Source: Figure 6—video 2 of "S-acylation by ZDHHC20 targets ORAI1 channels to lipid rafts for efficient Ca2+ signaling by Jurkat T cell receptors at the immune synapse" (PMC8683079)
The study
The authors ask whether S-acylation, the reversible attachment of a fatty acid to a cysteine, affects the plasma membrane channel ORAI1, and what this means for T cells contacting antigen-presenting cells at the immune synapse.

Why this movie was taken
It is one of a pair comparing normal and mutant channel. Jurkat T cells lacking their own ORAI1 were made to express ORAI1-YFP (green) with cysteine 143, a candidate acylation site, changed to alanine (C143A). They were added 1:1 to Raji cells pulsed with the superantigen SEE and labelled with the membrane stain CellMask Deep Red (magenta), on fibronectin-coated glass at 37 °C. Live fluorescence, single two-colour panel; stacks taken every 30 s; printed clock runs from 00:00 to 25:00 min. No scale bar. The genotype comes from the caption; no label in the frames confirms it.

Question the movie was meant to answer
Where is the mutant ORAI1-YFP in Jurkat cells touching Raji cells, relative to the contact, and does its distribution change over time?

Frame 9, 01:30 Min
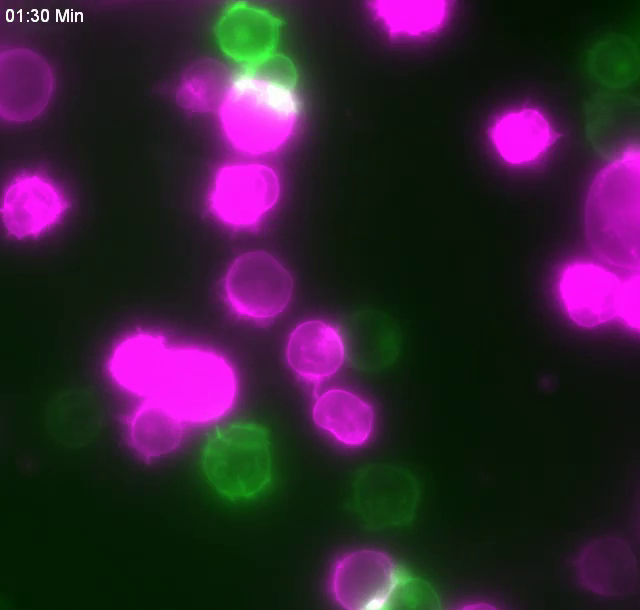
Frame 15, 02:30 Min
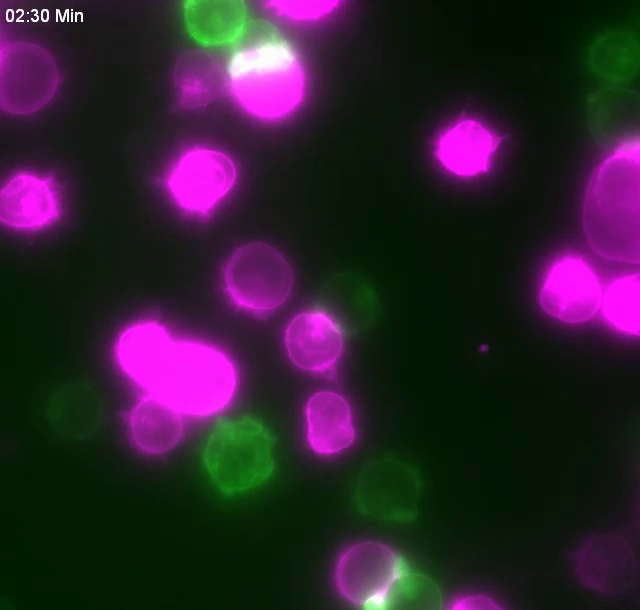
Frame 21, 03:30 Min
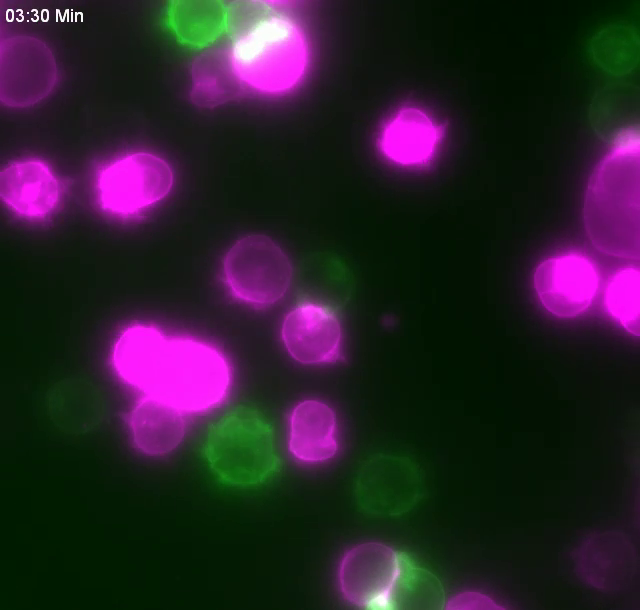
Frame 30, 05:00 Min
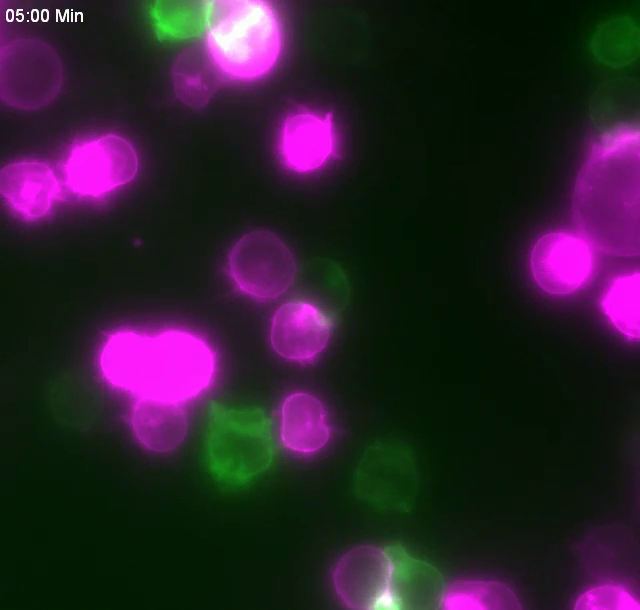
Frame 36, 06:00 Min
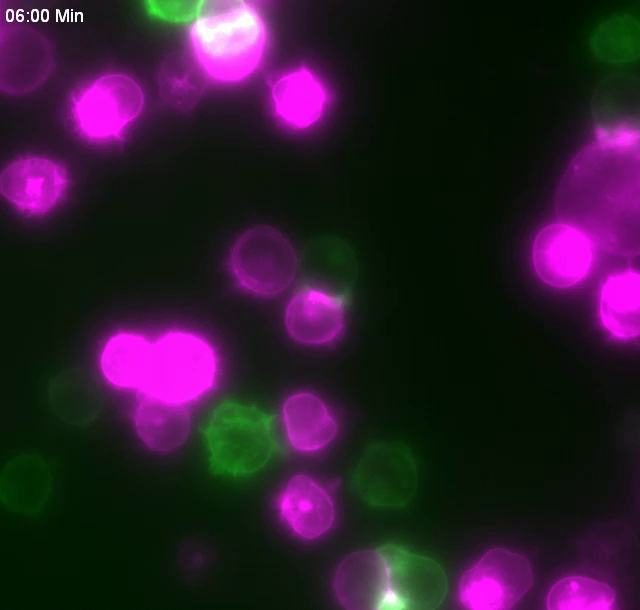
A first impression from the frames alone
Raji CellMask-rich membrane stays polarised to the synapse and becomes compact with it. Seen: the small Raji cell is brightest on its Jurkat-facing side from early contact onward. Close up, strands spread inward from the contact and later gather into a compact patch beside the channel patch, while the rest of the Raji stays a pale disc. The patch keeps facing the Jurkat as the pair turns. The nearby unpaired pale Raji instead develops a central spot. The giant Raji also shows bright CellMask spots where it meets its Jurkat (about 07:00–10:00). Known: antigen-presenting cells can polarise organelles toward a T cell. Inference: the Raji may be steering endocytosed membrane to the contact, so the B cell may polarise too. Layered membrane at the contact could look the same.

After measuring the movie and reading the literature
One B cell's membrane dye faces the T cell
In one B cell, a bright patch of membrane dye stayed on the side facing its T-cell partner for about 24 minutes, but that cell was already lopsided before contact, at first it turned as a whole, the patch did not shrink, and other pairs gave mixed results.

One of five Raji-Jurkat pairs examined shows a distinct CellMask patch that keeps facing the T cell. One more faces weakly, one drifts toward its contact late, and two do not face. The tests that would establish B-cell polarisation, an organelle marker, optical sections and a no-superantigen control, are not available.

In pair 1 the facing is real. Over 30 time points of this one cell the patch lay on average 2 degrees from the Jurkat direction (SD 14.5), never more than 28 off, while the axis ranged over 117 degrees. Its centre is half to two thirds of a radius from the cell centre and strands reach further in. Contact membrane seen at a tilt is therefore less likely as the only source, but widefield imaging cannot exclude it.

Steering is not shown. At frame 3 the cells were still apart, yet the patch already pointed toward the Jurkat, with a range of -34 to +18 degrees under different settings. That is one partly saturated frame. From frame 6 to 18 the axis turned 72 degrees, the patch 80, the outer tether 60, and image registration gave 62 to 80. The simplest reading is a lopsided cell turning bodily. Active holding afterward is untested.

Compaction is not confirmed: area and spread stayed flat or rose slightly, and green did not shrink in step. Contrast rose because the rest of the cell faded more than the patch; bleaching, dye loss and uptake cannot be separated.

Other pairs are mixed. Pair 2, patchless by eye, measured within 12 degrees of its Jurkat at low contrast, which contact layering could give and which also favours polarisation. Pair 3's spot stayed near the centre for eight minutes after contact, though its contact half brightened. In the partner movie one crescent moved from about 94 to 32 degrees off and another stayed away. The giant Raji's spots lie over the Jurkat.

The paper uses CellMask only as a label and quantifies the Jurkat side. Its wild-type examples resemble scenes in this supposed mutant movie, so the labels may be swapped; genotype should not be leaned on.

A review already describes B-cell centrosome and Golgi turning toward T cells. Here one Raji shows a lasting asymmetry, most likely an off-centre dye-loaded endosomal cluster present before contact; its identity and cause are inferred. What is left as new is that single pre-contact case.

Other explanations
1. Active Raji polarisation, about 20%. For: sustained facing in pair 1; pair 2 within 12 deg; V1B drifts from 94 to 32 deg after contact; known B-side polarity. Against: asymmetry precedes contact in pair 1 and the cell turns whole; pair 3's spot stays near the centre for 8 min after contact; V1A never faces. Pair 3 may only need more time.
2. Layered or tilted contact membrane, ruffles or overlap, about 25%. For: blue maximum along the axis is at 0.6-0.8 R in frames 21-126, next to green at 0.8-0.9 R; pair 2 shows that a low-contrast facing asymmetry arises with no visible interior patch; pair 3's Jurkat-side half brightens on contact while its spot stays central; V1B ends with a bright contact line as its crescent dims. Against: in pair 1 the patch centre is 0.51-0.65 R from the centre, strands reach further in, and it is present at frames 3-9 before a clear green patch. For the giant Raji this, or membrane shed onto the Jurkat, is preferred.
3. Green bleed-through into magenta: not supported; bright Jurkats give only a faint outline in blue.
4. T cell docking on the membrane-rich side: a variant of the best explanation; one pair cannot test it.

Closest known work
Nearest opened: PMC4780025, a review stating that B cells polarise in a B-T synapse with both centrosome and Golgi reorienting, apparently citing Duchez et al., Reciprocal polarization (original not opened). Same: B-side organelles face the T cell. Differs: identified organelles, against a nonspecific dye in one clear pair. What is left as new: only a live record of one Raji in which the asymmetry was there before contact.
PMC4883795 (opened): in SEE-loaded Raji, transgelin-2 moves to the B-cell side of the contact; an actin-binding protein, not membrane.
PMC7177964 (opened in part): review; the Raji-Jurkat passage concerns T-cell MVB traffic. PMC7890359: no matching passage.
Abstracts only: PMC4445385 (B-cell polarity), PMC8863768 (B-cell MTOC and lysosomes toward immobilised antigen), PMC5681288 (membrane dye NR12S entering the recycling compartment; analogy only).

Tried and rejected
Compaction: area and rms flat or slightly rising. Steering inside a still cell as the cause of the early turn: tether, rim, patch and axis turn together. Facing as a general rule: pair 3 and V1A fail. My own first statement that pair 2 shows nothing: corrected, it has a weak facing brightness. Bleed-through. Giant Raji as a repeat: cropped, spots over the Jurkat. Top cluster: saturated. Weak points: the pale control Raji sits beside the same Jurkat; only one other unpaired Raji was measured; pair 2, V1A and V1B were placed by hand; some late pair-3 fits are poor (frames 138-150).

